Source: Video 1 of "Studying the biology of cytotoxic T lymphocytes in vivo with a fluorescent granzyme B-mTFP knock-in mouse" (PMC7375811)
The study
The authors made a knock-in mouse in which granzyme B, a protein of the cytotoxic granules of killer T cells (CTLs), is fused to teal fluorescent protein (mTFP) at its own gene, and test its use for imaging CTLs in culture and in living mice.

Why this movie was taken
It belongs to the in vivo graft experiments. Pancreatic islets (from DBA/2 donors in the allograft experiments; the caption does not name the donor) were placed in the anterior chamber of the eye of a knock-in recipient (C57BL/6 background) and filmed 14 days later under isoflurane. Green: GzmB-mTFP, the CTL marker. Red: rhodamine-dextran (70 kD), the blood vessel marker, injected into the tail vein 15 min before imaging. Two-photon microscopy (880 and 1040 nm), single panel; each frame is a maximum projection of 11 planes over 40 µm. Printed clock (min:s) runs from 00:00 to 37:12. Scale bar 50 µm.

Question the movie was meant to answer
What is the blood supply of the transplanted islet like at this stage, and where are the GzmB-mTFP-positive cells relative to the vessels over time?

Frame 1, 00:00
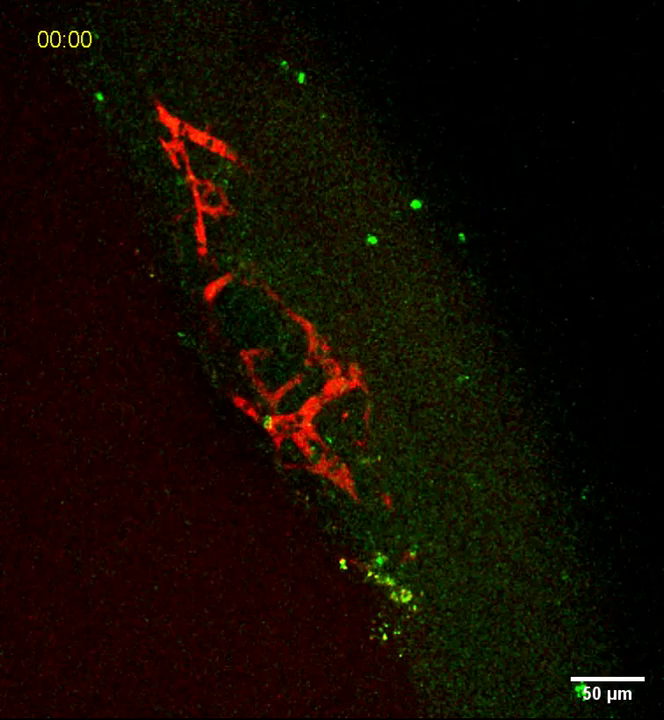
Recipient killer T cells here face a transplanted islet that depends on a new blood supply. An islet is a ball of endocrine cells that senses glucose and releases insulin through dense capillaries. Isolation cuts these; in eye grafts, iris vessels and surviving donor endothelium rebuild them, starting a few days after grafting and finishing at about four weeks (PMC8104082). Naive CD8 T cells make little granzyme B. Activated CTLs store it in granules and release it at contact with a target, so GzmB-mTFP reports armed host cells, although NK cells can also make it. The movie asks where these cells sit relative to flow.

At day 14 the graft region already has perfused vessels: dextran fills a branching, looping network about 300 µm long, with capillary-sized and wider segments. Dextran outlines these segments sharply and is nearly absent from the pocket inside the large loop. A faint, even rhodamine-channel haze fills the space on the graft's free side, perhaps dextran in the aqueous humour, so the barrier may not be tight. The gaps in the network may be unperfused or lie outside the imaged depth.

A few compact GzmB-mTFP bodies, roughly 5–8 µm across, lie outside the perfused vessels, some 70 µm or more away, so they are probably extravasated CTLs. Several sit in a vessel-free tissue band over 100 µm thick on the graft's other side, probably obliquely cut cornea rather than islet; in similar grafts T cells arrived from the cornea (PMC7369940). One granular body touches a vessel. A speckled cluster beyond the network's end carries both signals, perhaps autofluorescent or dextran-loaded phagocytes rather than CTLs. One frame cannot show who is moving or killing.

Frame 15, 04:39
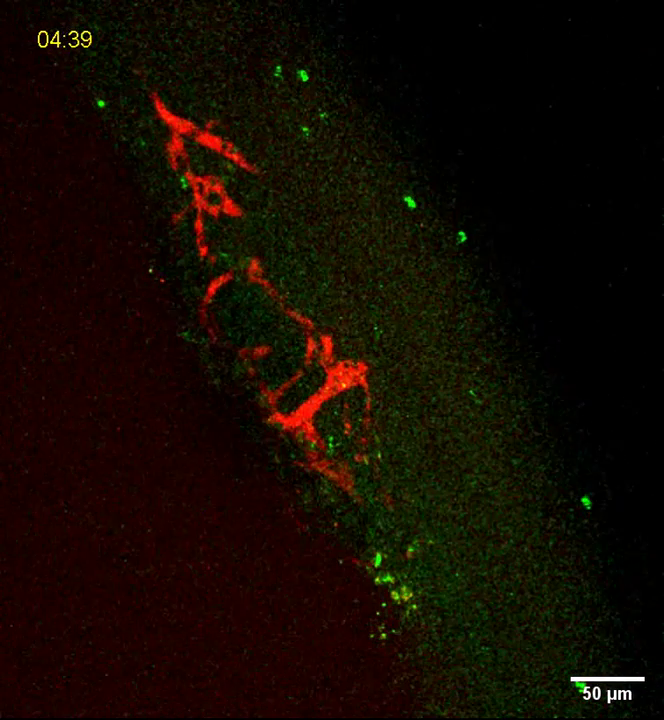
The graft keeps its blood supply while most of the GzmB-mTFP bodies stay nearly in place. Vessel segments drop out and return within a minute or two, and the segment along the graft's edge does so more than once. Growth or regression cannot reverse that fast, so the tissue is probably shifting through the imaged depth, though brief flow changes remain possible. This makes depth the likelier cause of at least some of the earlier gaps. Dextran forms no local plume around the vessels.

The granular body beside that edge segment is seen at 02:04 and 02:35, when the segment is not, and again with it at 03:37, always within about 3 µm of one place. It therefore has its own position in depth and is not an effect of the filled vessel. This supports a cell held at or near the vessel wall, although not which side of it.

Away from the vessels, the trackable bodies shift only about 6 µm or less in 4.6 minutes, well below the several µm per minute typical of crawling T cells. One changes from round to elongated or two-lobed, perhaps by reshaping or redistributing its granules. Its neighbour vanishes within the first minute, having probably left the imaged depth; this is not evidence of death or degranulation.

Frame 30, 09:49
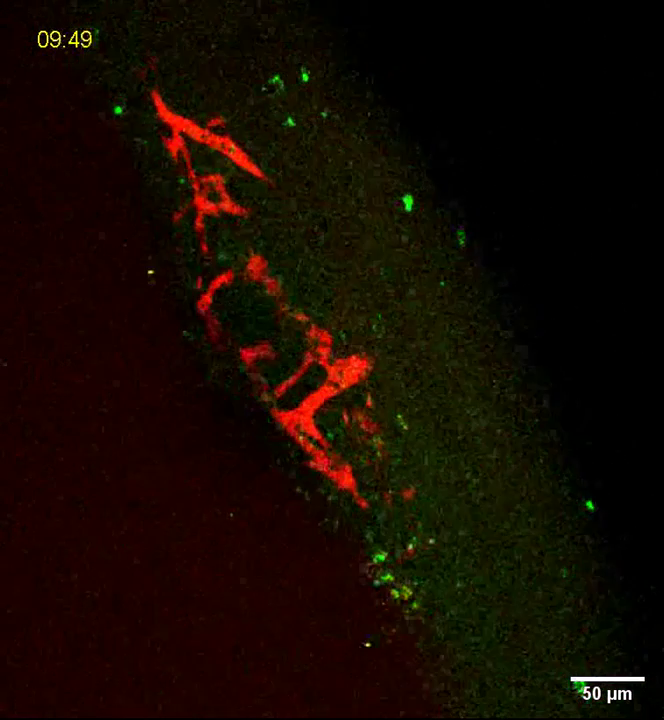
Two GzmB-mTFP bodies now crawl, while others hold position. The one beside the upper end of the network stays put until about 06:12, then moves roughly 12 µm toward the vessels by 09:49, averaging about 3 µm per minute. A second, on the other side of that branch, drifts about 11 µm in nearly the opposite direction. Tissue drift would carry both the same way, and the upper vessels stay fixed, so these are probably living cells migrating outside the perfused lumen. The first cell's pause, then movement, suggests stop-and-go search, although neither cell reaches a vessel or a visible target. The brightest body away from the vessels stays within about 2 µm, compatible with arrest at a target or in a confining matrix.

Perfusion persists with no local dextran plume. The branch beside the large loop thickens, thins and then breaks up as the lower edge segment brightens; such opposite changes fit a shift or tilt in depth better than a general fall in flow. The granular body at the graft's edge also returns at 08:47 in its former place, so it was probably out of depth in between rather than gone.

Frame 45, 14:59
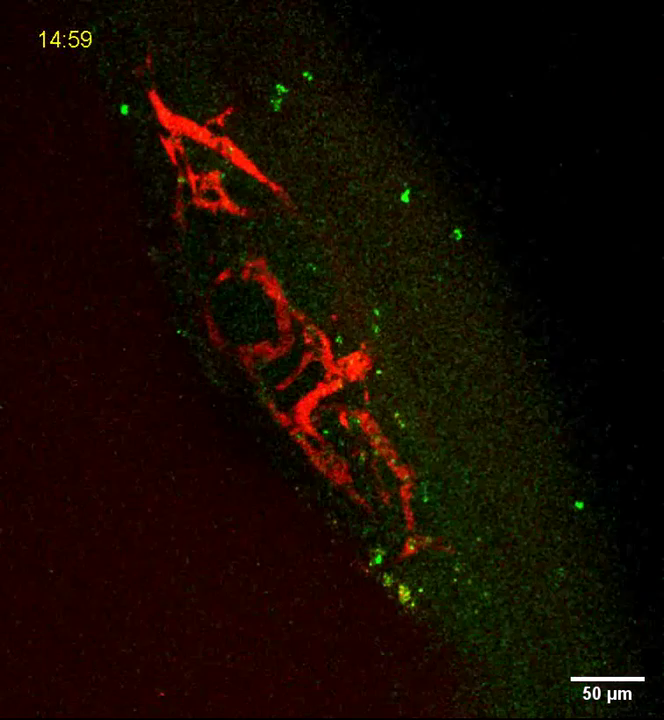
The graft's blood supply proves more continuous than earlier views showed. A perfused vessel roughly 90 µm long fills in piecemeal along the lower network from about 11:22 and ends in a branched tip, while the large loop closes on its far side. Endothelial sprouting takes hours to days, and the lower edge segment fades meanwhile, so a depth shift is the likeliest cause, although reperfusion cannot be excluded. The dual-signal cluster therefore lies only some 15–30 µm from perfused vessel, not beyond the blood supply.

Two GzmB-mTFP cells outside the vessels now come together in the vessel-free tissue. The second crawler keeps its direction for another 16 µm, about 3 µm per minute, while a neighbour moves some 7 µm toward it; by 14:59 they are about 9 µm apart. A third body close by shifts only about 2 µm, so tissue drift does not explain this. They may share an attractant or a target, but neither is visible, and the crawler does not approach the graft. The cell beside the upper vessels slows to about 4 µm in five minutes, and the brightest outlying cell also moves only about 4 µm while changing outline. Another far from the vessels creeps about 7 µm toward the graft. A GzmB-mTFP spot overlaps the edge vessel at 11:22 and 12:55, then is lost; in projection it could be inside, attached to or above the vessel. Neither entry nor killing is visible.

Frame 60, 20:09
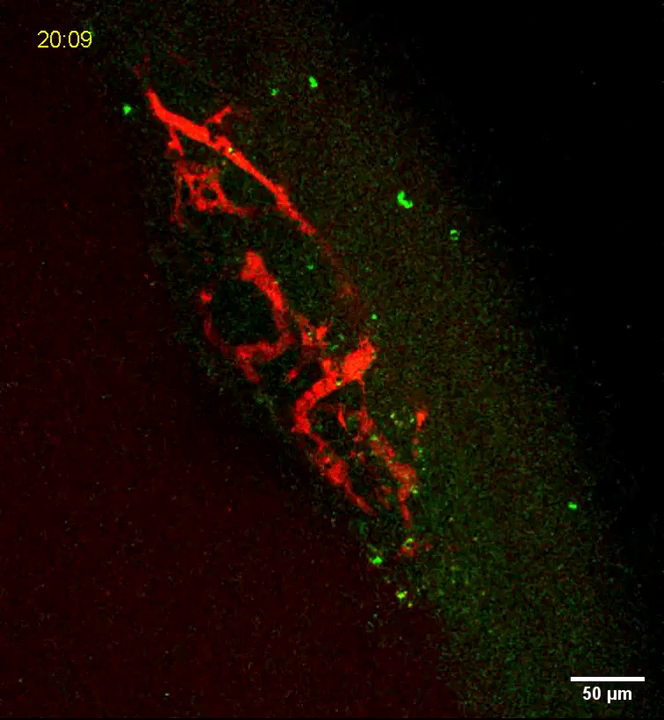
The islet's upper and lower blood supplies probably belong to one connected bed. The dextran-filled upper vessel lengthens by about 30 µm, mostly after 18:05, and a faint continuation now reaches toward the thick central vessel. Meanwhile the lower network's branched tip fades and the branch beside the large loop breaks up. Since about 10:00 the outer margin of the vessel-free tissue has also moved outward by 12–16 µm, while the vessels shifted less than 3 µm sideways. That is what a section sliding through a curved eye should show, so a depth shift explains these changes better than growth, though delayed filling of the faint stretch remains possible. The dual-signal cluster also nearly vanishes by 17:34 and partly returns, so its shrinkage is not evidence of cell loss.

The GzmB-mTFP cells mostly hold position. Of the two that had come together, only one dim body remains by 16:32, so contact between them cannot be followed. The cell beside the upper vessels has nearly stopped (about 2 µm), and the farthest one creeps some 4 µm toward the graft. The brightest outlying cell repeatedly changes from compact to two-lobed, ending as a curved body about 12 µm long without leaving its site. It is probably alive, either probing locally or redistributing its granules, but no target or killing is visible.

A bright GzmB-mTFP body reappears at the graft's edge at 17:34, within a few µm of its earlier site, and a small spot recurs at one place on the central vessel. Neither is free in the flow; they may be adherent or perivascular.

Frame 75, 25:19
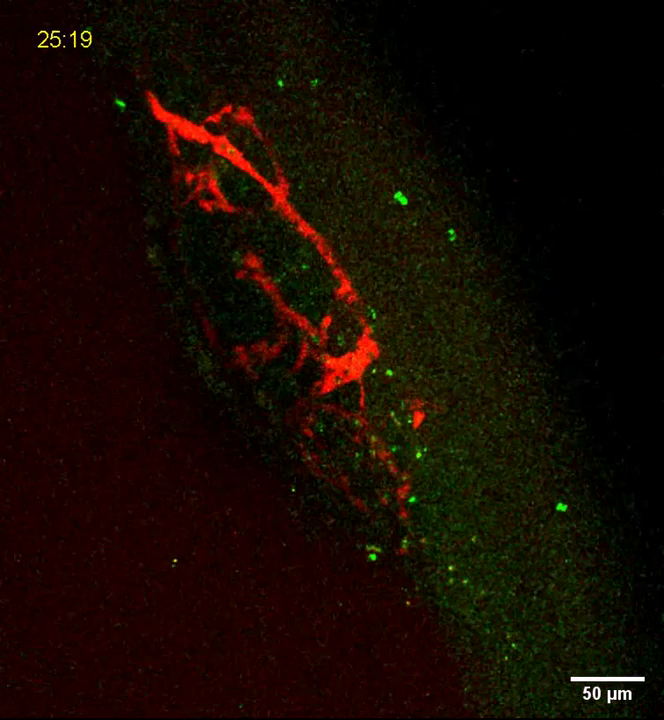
The islet's upper and lower blood supplies now appear connected: dextran joins the upper vessel to the thick central one at 21:42. The junction breaks up by 23:15 and largely returns by 24:17. A side branch of the upper vessel also resolves into a loop about 60 µm long, while the large loop and lower network fade. Such opposite changes still favour a shift or tilt in depth over remodelling. Dextran forms no plume and stays nearly absent from the pocket inside the large loop. The rhodamine-channel haze in the vessel-free tissue beside the graft, however, is now nearly 20% stronger than at the start, while the GzmB-mTFP-channel haze there and the haze in the space beyond the graft are almost steady. Some dextran may be seeping into that tissue, or the section may have changed.

The farthest GzmB-mTFP cell holds still until about 21:42, then moves some 8 µm toward the graft, about 2 µm per minute. Resuming in the same direction suggests guided approach, perhaps by chemokine, but one cell cannot prove it. The cell beside the upper vessels moves about 6 µm away from them and elongates, so approach is not universal. The brightest cell again changes outline without leaving its site.

Small GzmB-mTFP spots become clearer beside the lower vessels and recur in the gap between the upper and central vessels. Another stays within about 5 µm in the vessel-free pocket between the large loop and upper vessel. They may be extravascular cells or granules, more likely brought into view than newly recruited.

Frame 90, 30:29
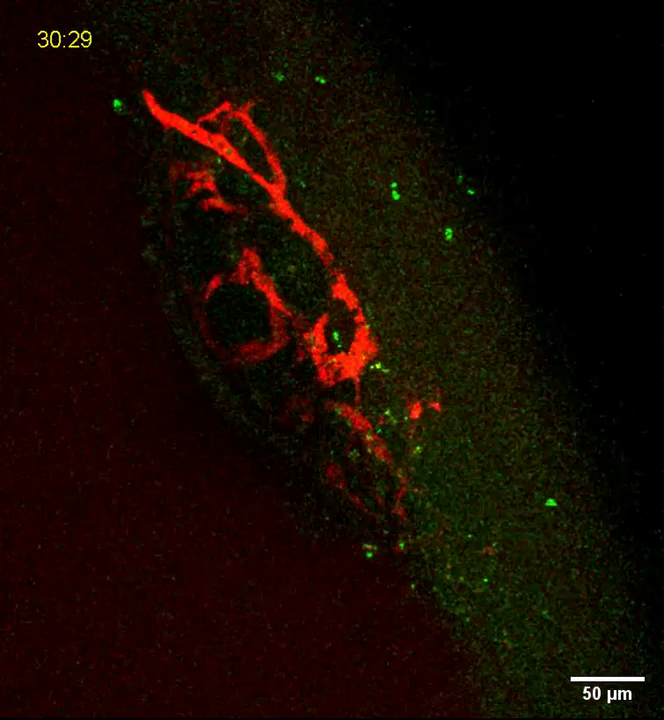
A GzmB-mTFP body, probably part of a CTL, sits in a tissue pocket nearly encircled by perfused vessel. The thick central vessel resolves into an almost closed ring about 45 µm across, and the spot stays within about 3–4 µm in its dextran-free centre. It has been detectable at this site, on and off, since about 15:30, before the ring resolved. That favours an extravascular body held within the graft over one in flow, although projection could still hide a vessel wall above or below it. Meanwhile the large loop closes around a vessel-free pocket about 35–40 µm wide, large enough for a small group of islet cells, and a lower branch brightens at 27:54 and fades within a minute, again fitting a depth shift.

The farthest cell keeps creeping toward the graft, about 5–7 µm, which strengthens its persistent direction. The brightest cell breaks into two or three lobes and shifts about 5 µm; it may be reshaping, or be two touching cells, so killing cannot be inferred. Two further GzmB-mTFP bodies come into view near the outer margin of the vessel-free tissue from about 28:00, probably uncovered by the depth shift rather than newly arrived.

A spot beside the central vessel that carried mainly GzmB-channel signal at 25:50 shows both signals at 26:52, so my earlier reading of such spots as GzmB-positive cells or granules weakens; they may be autofluorescent or dextran-loaded phagocytes.

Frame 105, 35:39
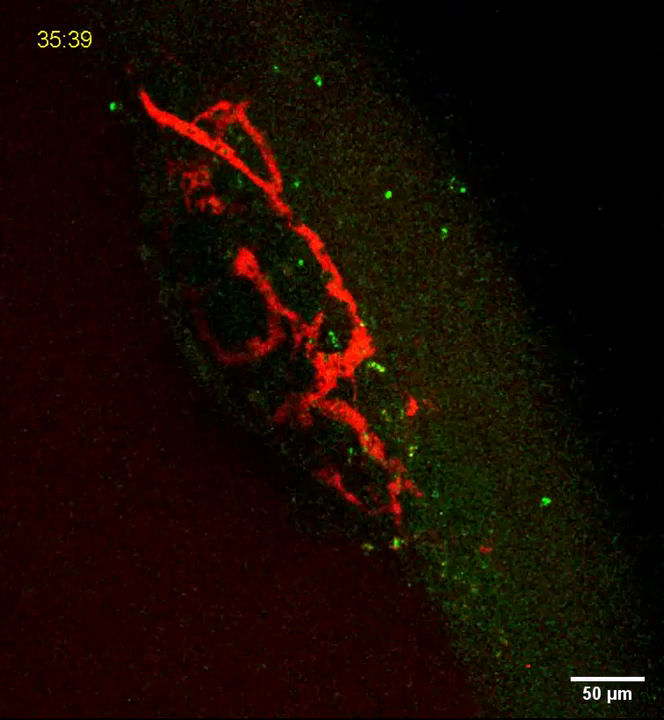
The islet's central and lower blood supplies are probably one connected bed as well. A branch below the thick central vessel brightens at 32:02, and by 35:39 dextran runs through it into the lower vessel. The far side of the large loop fades meanwhile, so a depth shift again explains this better than sprouting, although refilling is possible. Dextran forms no plume, although the rhodamine haze in the vessel-free tissue keeps rising slightly.

The GzmB-mTFP body in the vessel-ringed pocket stays there but resolves into several grains, as expected if granules scatter within one held cell. The small GzmB-mTFP spot in the vessel-free tissue between the large loop and upper vessel, faint at 30:29, is clear again by 33:35. It returns a few µm from where it had been seen for much of the movie, so this is a held body back in view, not an arrival.

The brightest outlying body goes from lobed to compact and loses about two-thirds of its GzmB-mTFP area between 32:02 and 33:35. Much of it has probably left the imaged depth, or one of two bodies has, so one reshaping cell is not favoured over two. The farthest cell moves about 4 µm toward the graft, but vessels and other cells shift about 3 µm the same way, so this step does not support guided approach.

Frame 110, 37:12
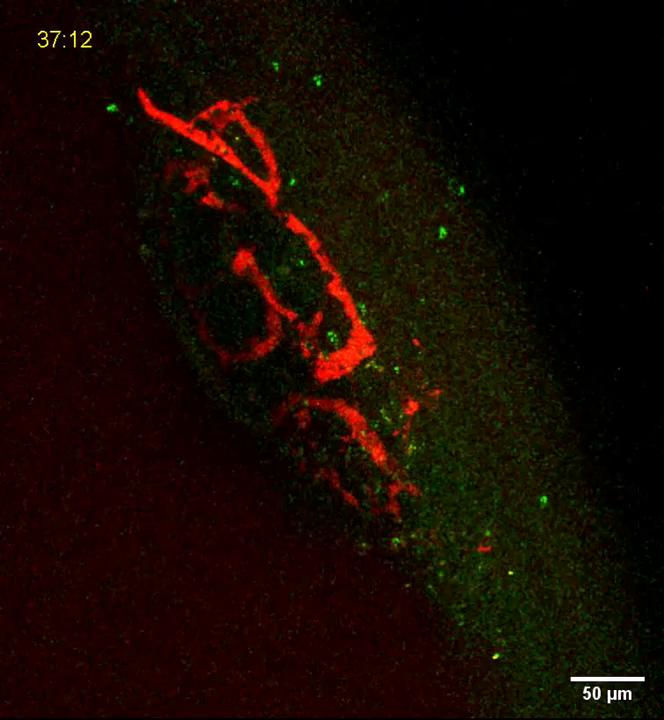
The islet graft stays perfused to the end, with sharply outlined vessels and no local dextran plume. The link between the central and lower vessels thins by 36:10 and is gone by 37:12, while a loose cluster of segments near the lower vessel comes into view. That speed again suggests a depth shift rather than regression, though a brief flow stop remains possible. The central-lower connection I proposed is therefore less secure, since vessels at different depths can overlap in projection.

The GzmB-mTFP grains in the vessel-ringed pocket stay put, consistent with a held cell, probably a CTL. The brightest outlying cell, now compact and some 50 µm outside the network, dims by 36:10 and then vanishes; after its stepwise shrinkage, it is more likely out of depth than emptied of granules. A granular signal shows again beside the central vessel's outer wall, where it has recurred since about 10:20, so it is probably held there, although in or outside the wall cannot be told.

Across the movie, most GzmB-mTFP-positive bodies lie outside perfused vessels and move little. The rhodamine haze in the vessel-free tissue ended about 25% above its starting level, so a slow diffuse leak is possible. These frames do not establish killing.

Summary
By day 14 the islet graft has a working blood supply, probably built from iris vessels and surviving donor endothelium (PMC8104082). Dextran fills branching and looping vessels about 300 µm long at 00:00 and keeps them sharply outlined to 37:12, with no local plume. Segments appear and fade within a minute or two, often in opposite directions: the lower network fills in by 14:59, the upper and central vessels join at 21:42, and the central-lower link present at 35:39 is lost by 37:12. This is too fast for growth or regression. The outer tissue margin also moves outward by about 20–30 µm while the vessels shift only about 8 µm sideways, so drift and jitter of the imaged depth probably explain most of it.

The few GzmB-mTFP bodies, probably host CTLs, mostly lie outside the vessels and move little. Several occupy a vessel-free band beside the graft, probably cornea. One cell beside the upper vessels pauses, moves about 12 µm (06:12–09:49), then slows. Another crawls about 30 µm through the band (02:35–15:30) and comes within about 10 µm of a neighbour that moves toward it. One body is held in a vessel-ringed pocket, detectable from about 15:30 to the end. No killing is visible.

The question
The movie answers this partly. It clearly shows a perfused network at day 14 (00:00, 20:09, 30:29), but its full wiring is uncertain because depth changes and the projection can hide or falsely create connections. The compact GzmB-mTFP bodies are mainly extravascular, many of them tens of micrometres from the nearest dextran-filled vessel (00:00, 09:49), and mostly stay there. Low mobility fits other eye allografts at day 13, where CD8 T cells had a median displacement of about 5 µm, and where infiltration started from the cornea (PMC7369940). A few signals touch or overlap vessels (00:00, 11:22, 17:34, 20:09, 37:12); one at the graft's edge recurs at one site for over 17 minutes, so it is not in free flow. Projections through 40 µm cannot say whether they are inside, attached or above. No crossing of a vessel wall is seen. Islet cells are unlabelled, so graft infiltration and target contact remain unresolved.

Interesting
1. The farthest GzmB-mTFP cell moves about 30 µm toward the graft between 09:49 and 37:12. Graft vessels shift about 8 µm and another outlying cell about 11 µm the same way, so perhaps 20 µm is its own. The crawler in the band, by contrast, does not approach the graft. Guided approach is possible; confidence is low. Drift-corrected 3D tracking of many cells, with chemokine receptor blockade, could test it.

2. The brightest outlying cell alternates between compact, lobed and curved shapes while advancing little, then shrinks and disappears after 32:02. It may be engaging a target or moving granules within a confined cell, but jumps in depth could also change its outline. Confidence in the cause is low. A membrane label, with target and calcium reporters and deeper stacks, would separate these.

3. Grainy bodies near the lower and central vessels carry both signals. They may be autofluorescent or dextran-loaded phagocytes, which would inflate counts of GzmB-positive cells; the study's confocal islet recording, whose long-wavelength signal is autofluorescence, also shows spots with both signals. Confidence is moderate. Non-reporter recipients, imaging before dextran and macrophage and CD8 labels would test this.

4. The rhodamine haze in the vessel-free band rises by about 25%, while the GzmB-mTFP-channel haze there and the haze in the space beyond the graft stay nearly steady. Slow dextran seepage is possible, but so is a changing section; confidence is low. Depth-locked imaging before and after dye injection would tell.

